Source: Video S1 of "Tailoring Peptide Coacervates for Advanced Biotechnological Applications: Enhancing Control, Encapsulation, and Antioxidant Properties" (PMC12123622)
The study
The authors made four short synthetic peptides (Trp-His-His-Trp with different end groups) and studied how they form coacervates, which are dense, peptide-rich liquid droplets, either in salty solution or while a drop of solution evaporates. There are no cells or organisms.

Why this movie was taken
It belongs to the basic description of the evaporation process. In the general method, a 2 µl drop of peptide in buffer with about 0.3 M NaCl dries on a clean glass slide at room temperature under a light or fluorescence microscope. This is a single-panel colour view, apparently fluorescence. Some of these peptides fluoresce on their own, and dyes were added in some experiments; which peptide or dye was used here is not stated. Frame interval, duration and scale are not given, and no clock or scale bar is visible in the frames supplied.

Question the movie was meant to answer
As the drop evaporates, does material in it move, and where and how do coacervates appear or change?

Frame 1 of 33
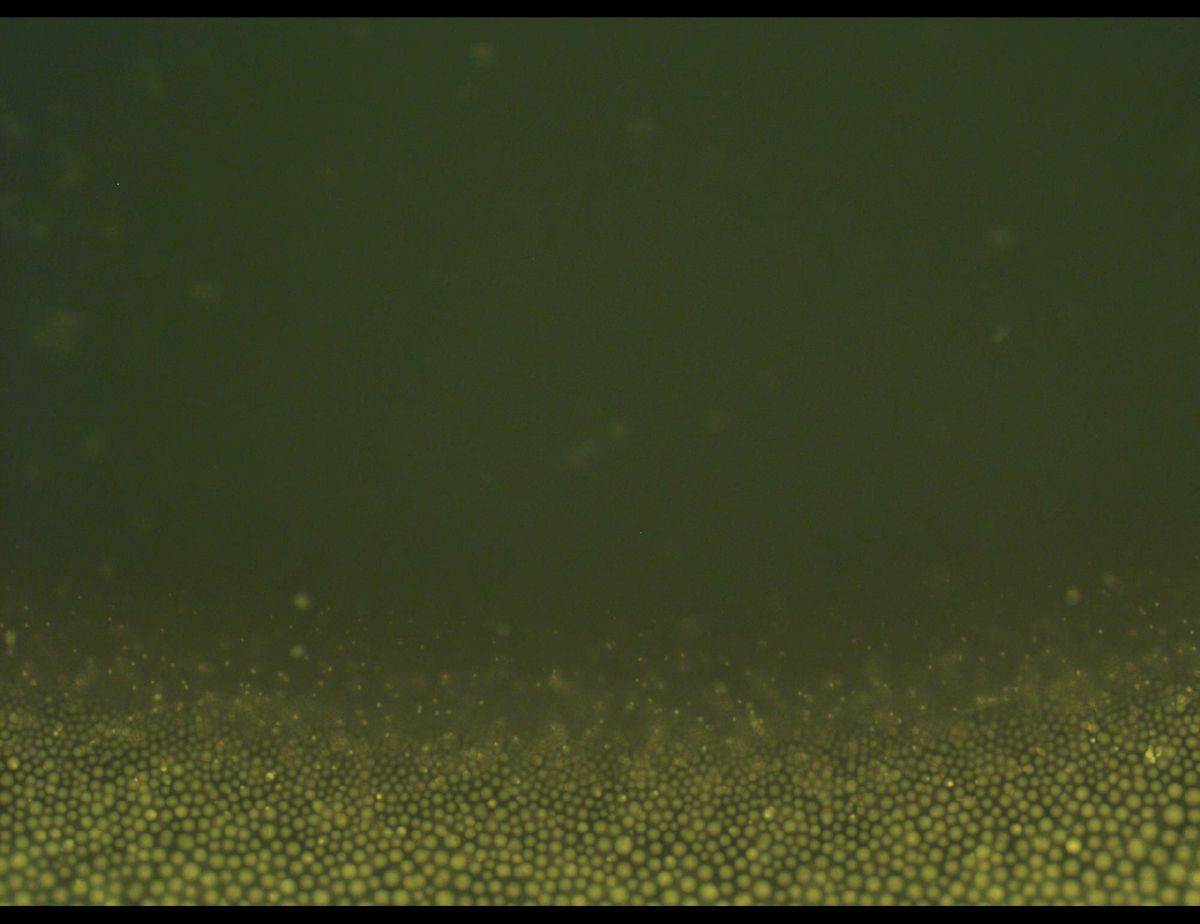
The system is a salty drop of short peptide, Trp-His-His-Trp, drying on glass. Each chain carries two aromatic tryptophans and two histidines, which probably stick chains together by stacking and hydrogen bonding, while salt weakens charge repulsion and favours association. As water leaves, peptide and salt both concentrate; past a threshold, the solution splits into a dense, peptide-rich liquid, the coacervate, and a dilute phase. In drying drops generally, evaporation is fastest at the pinned edge, so flow carries solute outward and the rim should cross the threshold first. The movie asks whether material moves this way, and where coacervates form and grow.

Phase separation is already well advanced here. Round, fluorescent coacervates crowd one side of the field, brighter than the liquid between them, so peptide or an added dye is enriched inside. They grade from large, closely packed droplets through smaller ones to fine specks, then into nearly uniform solution with a few blurred, out-of-focus bodies. The band curves around the clear region, suggesting that the drop's interior lies there and its rim lies beyond the large droplets, out of view. The size gradient fits older, more fused droplets nearer the rim and younger ones at the front, but size sorting by flow could also produce it. One frame cannot show motion.

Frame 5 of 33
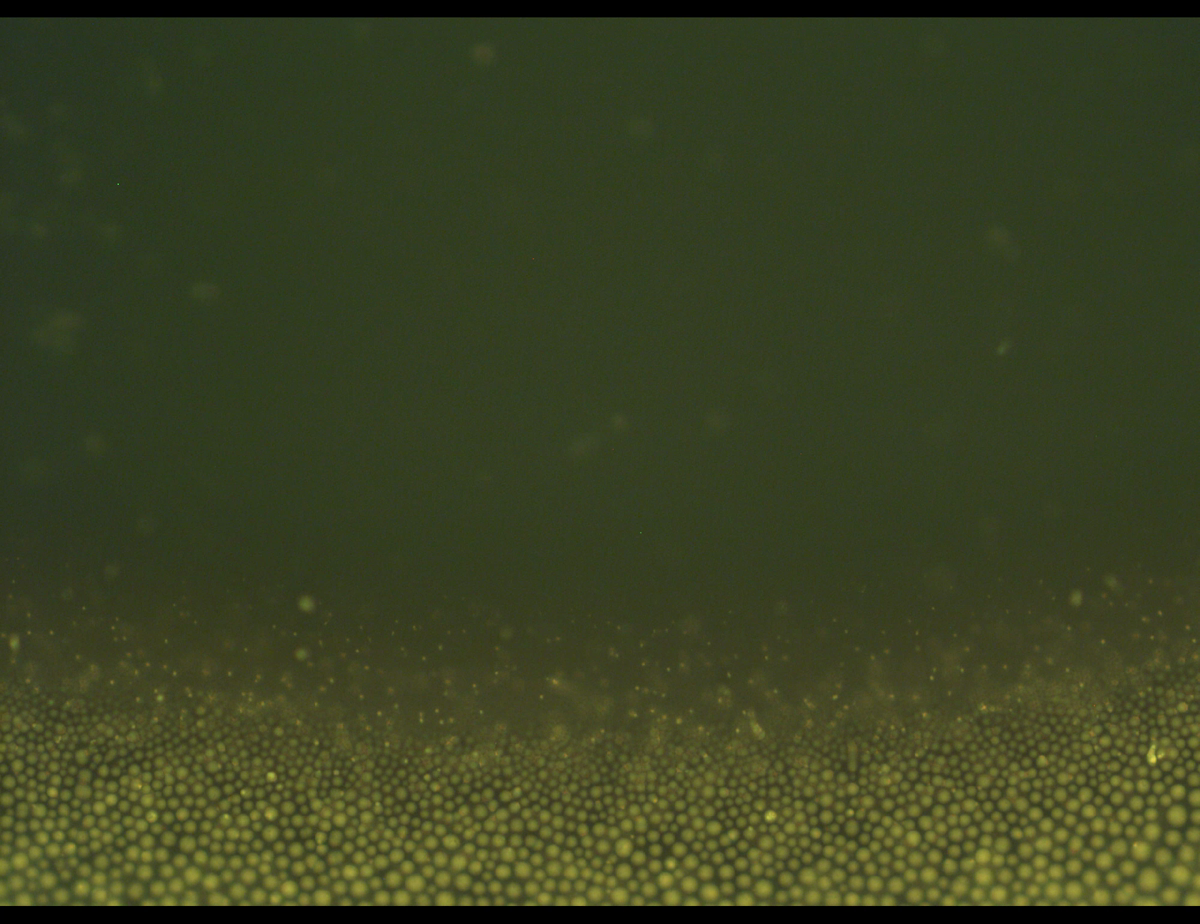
The drop is carrying material slowly toward the coacervate band, while the band itself begins to extend the other way, into the clear liquid. Fine specks ahead of the front move outward by nearly one packed-droplet diameter, and two larger blurred droplets near the front shift about a third as far. This fits liquid flowing outward to replace water lost at the rim, though the rim is still out of view. The limit of the specks and the edge of the packed layer nevertheless both lie slightly farther inward than before, so coacervates are probably condensing there as the solution concentrates, faster than the flow carries them away.

The flow is not uniform. Farther inside, one blurred body moves toward the band while a neighbouring pair edges away from it, and others stay put. Those bodies may lie at different heights in a circulating flow, with the still ones perhaps stuck to a surface.

The packed coacervates largely keep their places, but they are still liquid. Among the larger ones, touching neighbours merge and the product rounds up within about three frames, pulled by surface tension. Coalescence is therefore already coarsening the layer, which helps explain why droplets are larger toward the presumed rim.

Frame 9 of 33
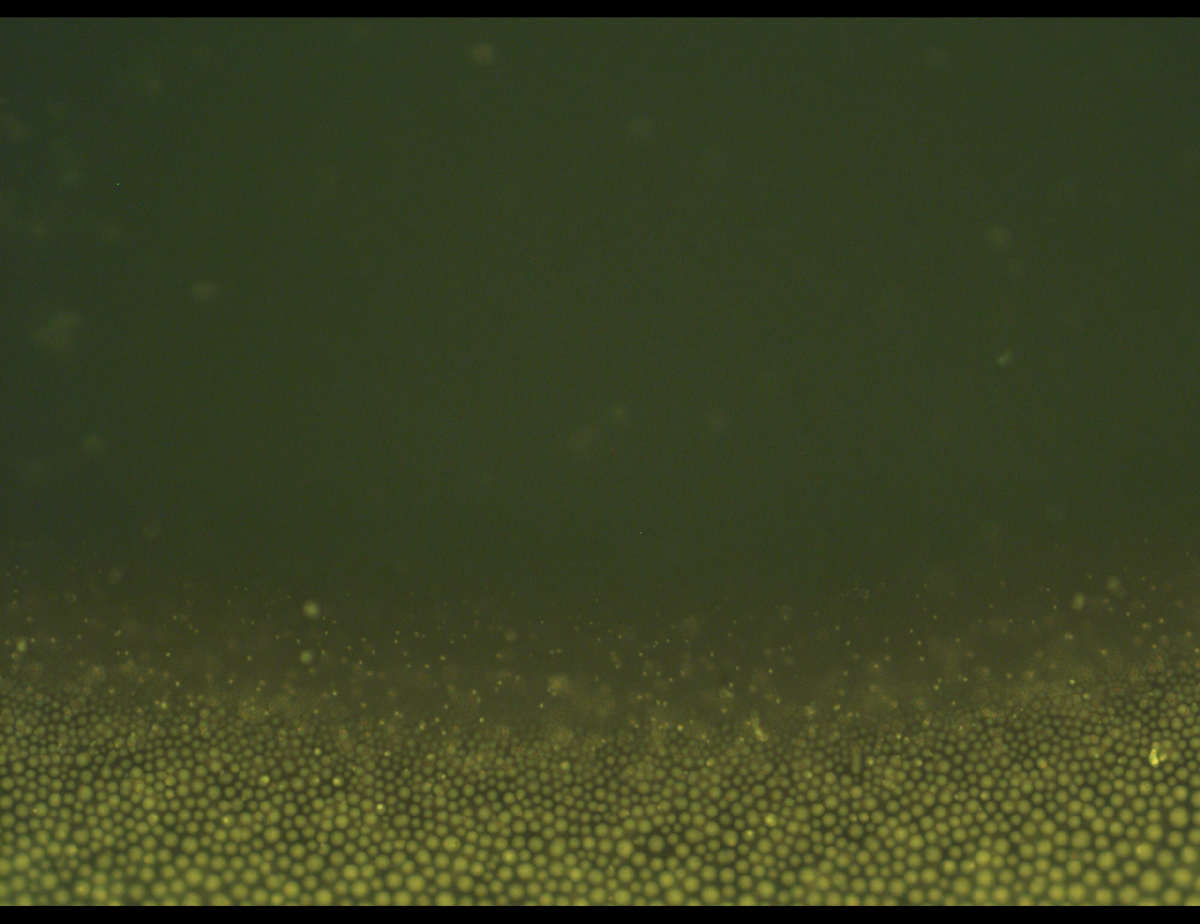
The drop keeps drawing material outward at about the same slow pace. Specks at the fringe and the two blurred droplets ahead of the front creep toward the packed coacervates, as expected if liquid is replacing water lost at the rim. Deeper in, the lone body still moves outward and the neighbouring pair still drifts inward. That persistence favours a layered, circulating flow over random diffusion, though the heights of these bodies are unknown.

The fringe of specks advances inward even as its members move outward. New faint specks appear within the field, just inside the old limit, and then brighten; a loose group of them emerges in liquid that was nearly empty. With few sharp specks farther inside to supply them, new coacervates are probably condensing at this boundary, although individual specks could also be entering the focal plane.

The packed layer follows, its inner edge moving inward by about one droplet diameter. Farther out, neighbouring coacervates touch, join and round up, so droplets become fewer and larger while the layer creeps outward much more slowly than the specks. A few bright specks shift among or over them, so flow probably continues past the front.

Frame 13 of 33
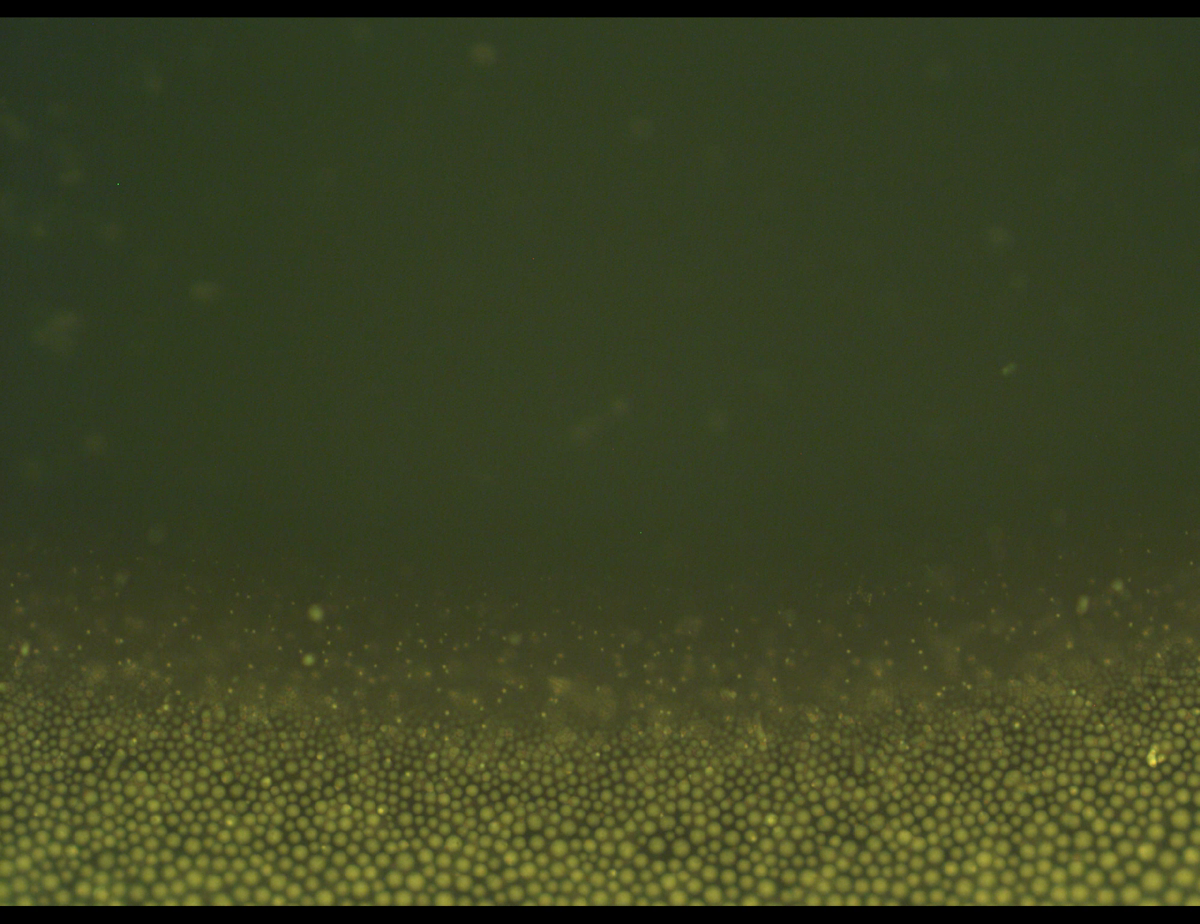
The drop keeps feeding its coacervate band, and the flow now shows some structure. The lone body deep in the clear liquid moves outward about two to three times as far as the blurred droplets just ahead of the front, while the inner pair still drifts inward. Fine specks around those blurred droplets also outrun them, by about two to one. Resistance from the crowded layer alone would slow both, so the larger droplets probably sit at a different height, in slower liquid. The one nearer the band also sharpens while bodies fixed farther inside stay equally blurred, so it is probably moving vertically toward the focal plane. Several fringe droplets slip the same way along the front, so transport is not purely radial.

Flow seems to pass over the packed coacervates: an elongated, blurred body among them shifts slightly outward, while the large droplets and a bright clump beside them hold nearly still. That supports anchoring or crowding of the main layer.

The packed layer is nevertheless coarsening and spreading. A pair of larger coacervates joins and rounds up within about two frames, and the specks and packed edge both extend farther inward. Growth at the inner front and fusion behind it now proceed together.

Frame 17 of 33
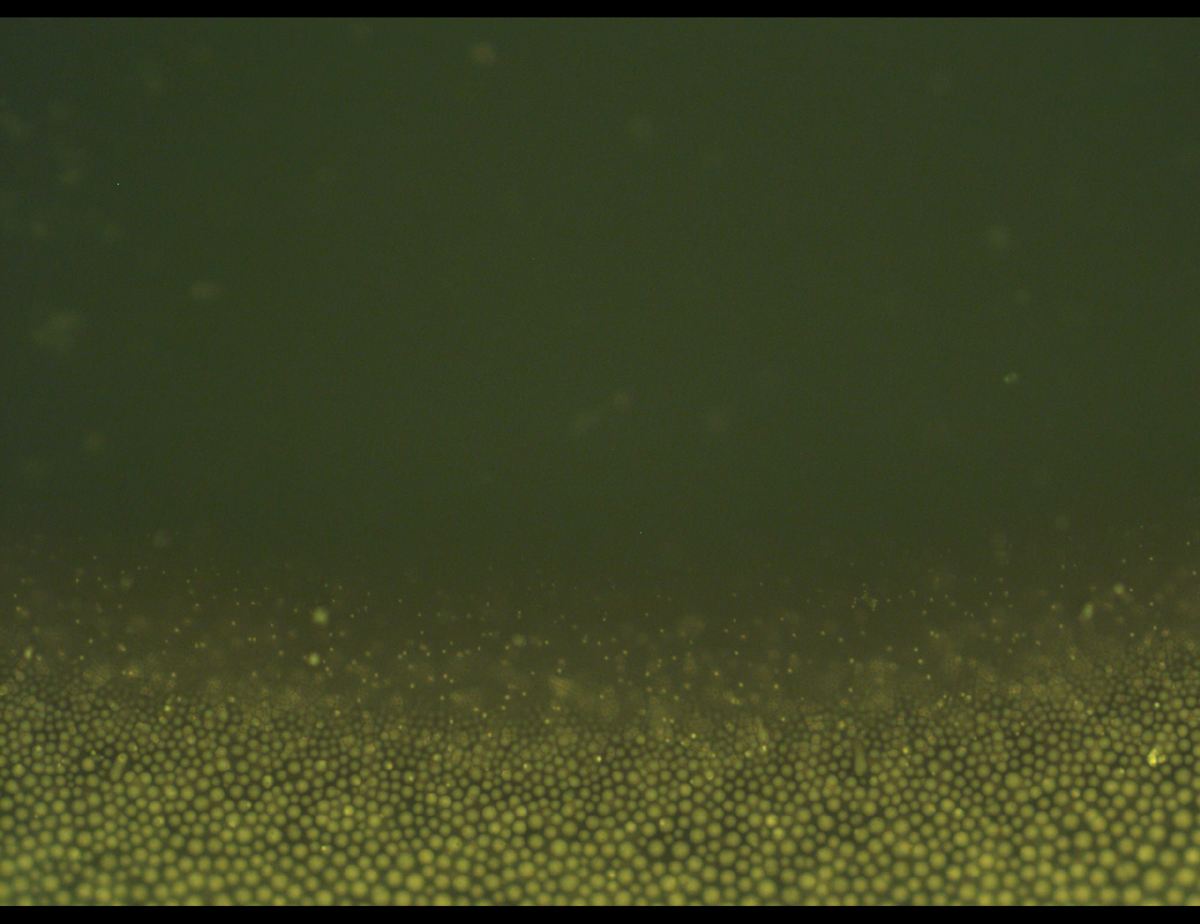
The drop is still moving material, but near the coacervate band part of the transport now runs along the front. The two blurred droplets just ahead of it slip steadily sideways; the one nearer the band has practically stopped advancing, and the other still creeps outward slightly. The packed coacervates and bright clump stay nearly put, so this is not whole-field drift. Fine specks also advance only about half as fast beside the packed layer as farther inside. Probably the outward flow weakens or turns where it meets the crowded layer, or uneven evaporation or surface tension around the rim drives a sideways current.

Deeper in, the lone body and a few faint ones on its side of the drop keep moving outward, faster than these fringe droplets, while the inner pair again drifts inward. The opposing paths still fit circulation.

New specks keep appearing farther inside, and the loose group among them gains members while creeping outward more slowly than the free specks around it. The packed edge advances again. Behind it, neighbouring coacervates join and round up within a few frames, and one bright pair near the clump has just become a single elongated droplet. The band is therefore growing inward by probable condensation and coarsening by coalescence.

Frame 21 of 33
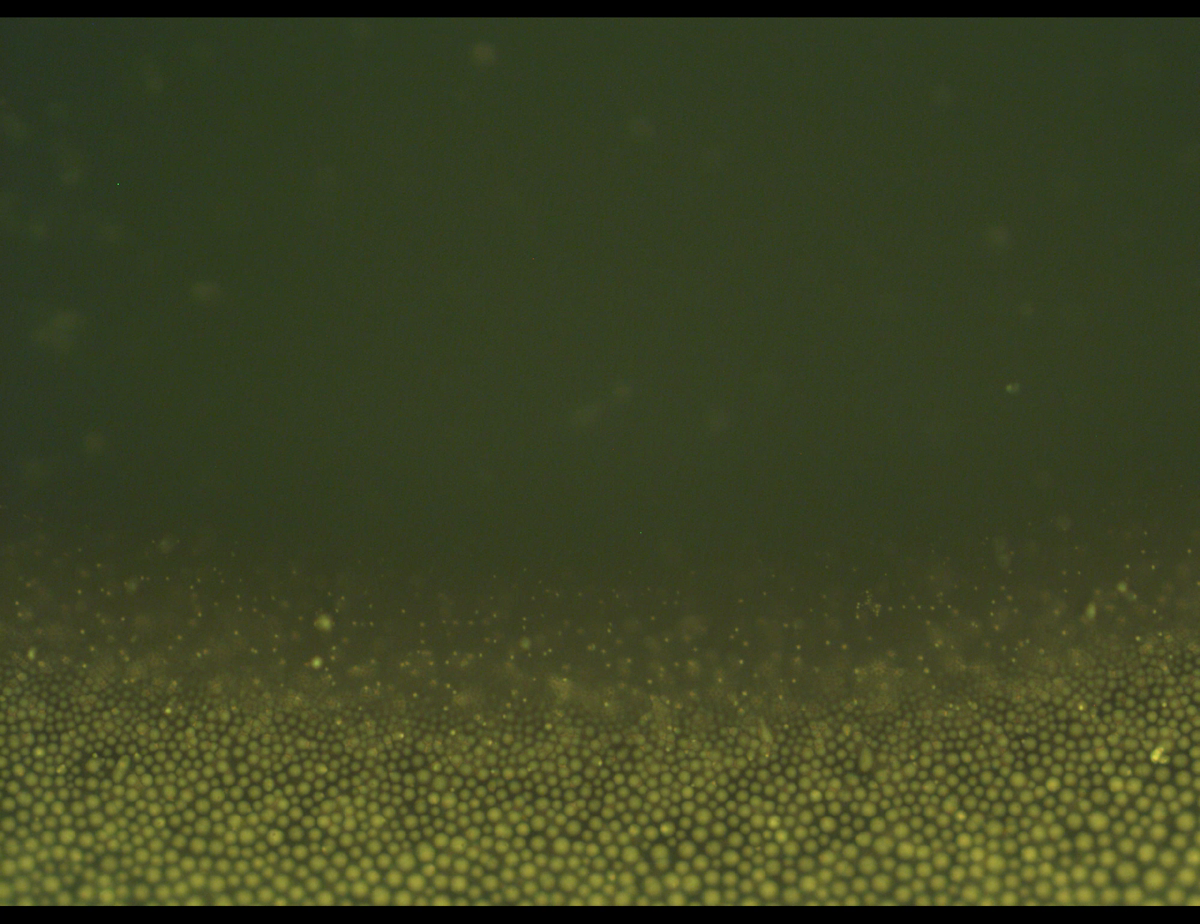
The drop is again pushing material outward at its fringe, and that flow slows as it nears the packed coacervates. Deep bodies on the lone body's side move farthest. The two blurred droplets ahead of the front move less, and the one nearer the band least, so the gap between them narrows slightly. The nearer one's earlier stall was therefore temporary. This graded slowing fits resistance from the crowded layer, though the bodies may also lie at different heights.

The inner pair still drifts inward, keeping circulation plausible, and both the specks and the packed edge extend farther into the clear liquid. The elongated body over the packed layer now slips mainly along the front, and the bright clump shifts and changes outline slightly, so it is not firmly anchored.

Most large coacervates hold their places, but near the clump two of them have fused. The joined droplet was about twice as long as wide at first; surface tension rounds most of it within two or three frames, leaving a nearly round, larger coacervate. The packed layer thus stays liquid and coarsens by coalescence. The elongated body, by contrast, keeps its roughly two-to-one shape throughout, so it is probably stiffer than these coacervates or held in shape by a surface.

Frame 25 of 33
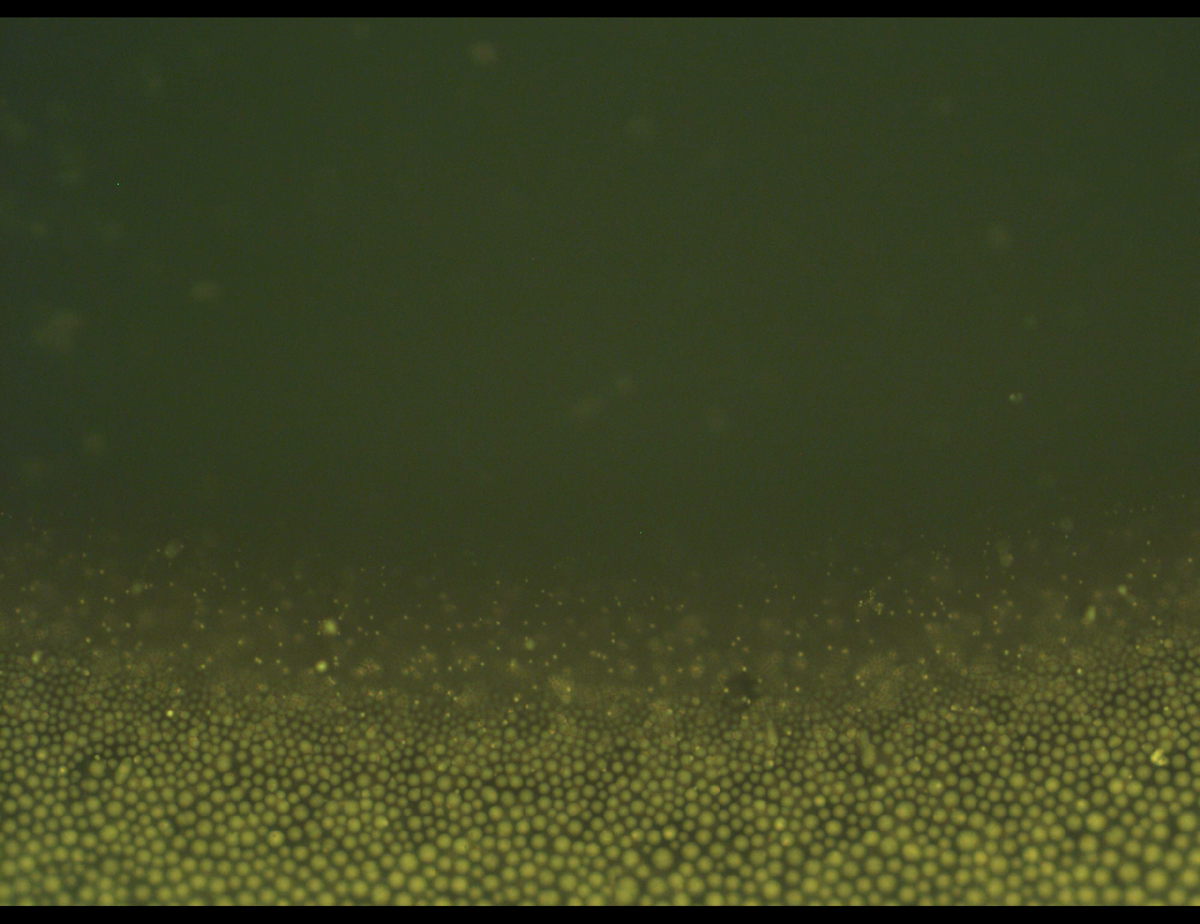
The drop produces its first abrupt local change: a small dark patch opens at the inner edge of the coacervate band, among the fringe specks. It starts as a faint discoloured smudge and darkens almost completely within the next frame, to about the brightness of the clear inner liquid. It then keeps nearly the same size, with specks still bright at its border. Fluorescent material has therefore either left this spot or been hidden. Coacervates in a hazy layer may have merged or pulled aside, opening a hole down to dilute liquid; a bubble, or a salt crystal excluding peptide, could look similar. Salt crystals are plausible because evaporation concentrates NaCl, but no facets are visible. The specks around it continue their ordinary outward drift, so the disturbance is local.

Elsewhere, transport continues as before: the lone body moves outward, the inner pair inward. The two fringe droplets now travel together, outward and along the front, without closing their gap, so the graded slowing described earlier is not constant. The packed edge and the specks keep extending inward. Most packed coacervates hold their places, but some neighbours join and round up, so the layer continues to coarsen.

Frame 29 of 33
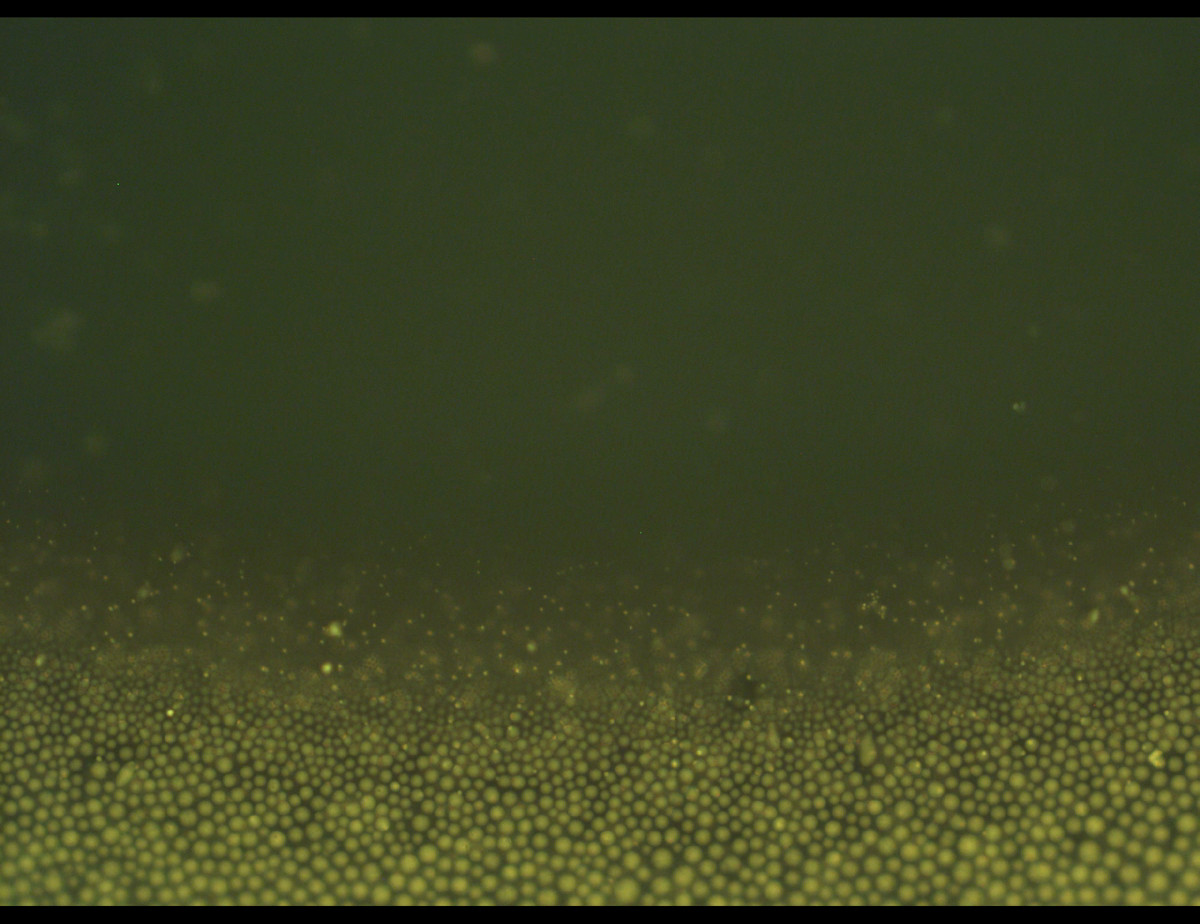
The drop keeps circulating, while the dark patch stays close to where it opened. The patch persists but narrows slightly as brighter haze and small coacervates cover one side. It creeps outward, but specks beside it travel about twice as far and the two fringe droplets slip farther along the front. The patch therefore belongs to a slower layer than the specks, probably the hazy, crowded coacervates near the packed edge, in which it is a partly refilling gap. A growing salt crystal fits less well; a bubble stuck in place remains possible, whereas one carried freely by the flow does not fit.

Deeper in, the lone body again moves outward while the inner pair moves inward by a similar distance, so opposing flow continues.

The faintest specks now reach farther inward, even as established fringe specks creep outward. Fixed bodies farther inside keep the same blur, so a general focus change does not explain this; new coacervates are probably condensing as the local solution concentrates. The bright clump becomes more compact, perhaps by turning. In the packed layer, two large neighbours touch and begin to merge, and others have already rounded up, so coalescence continues behind the advancing front.

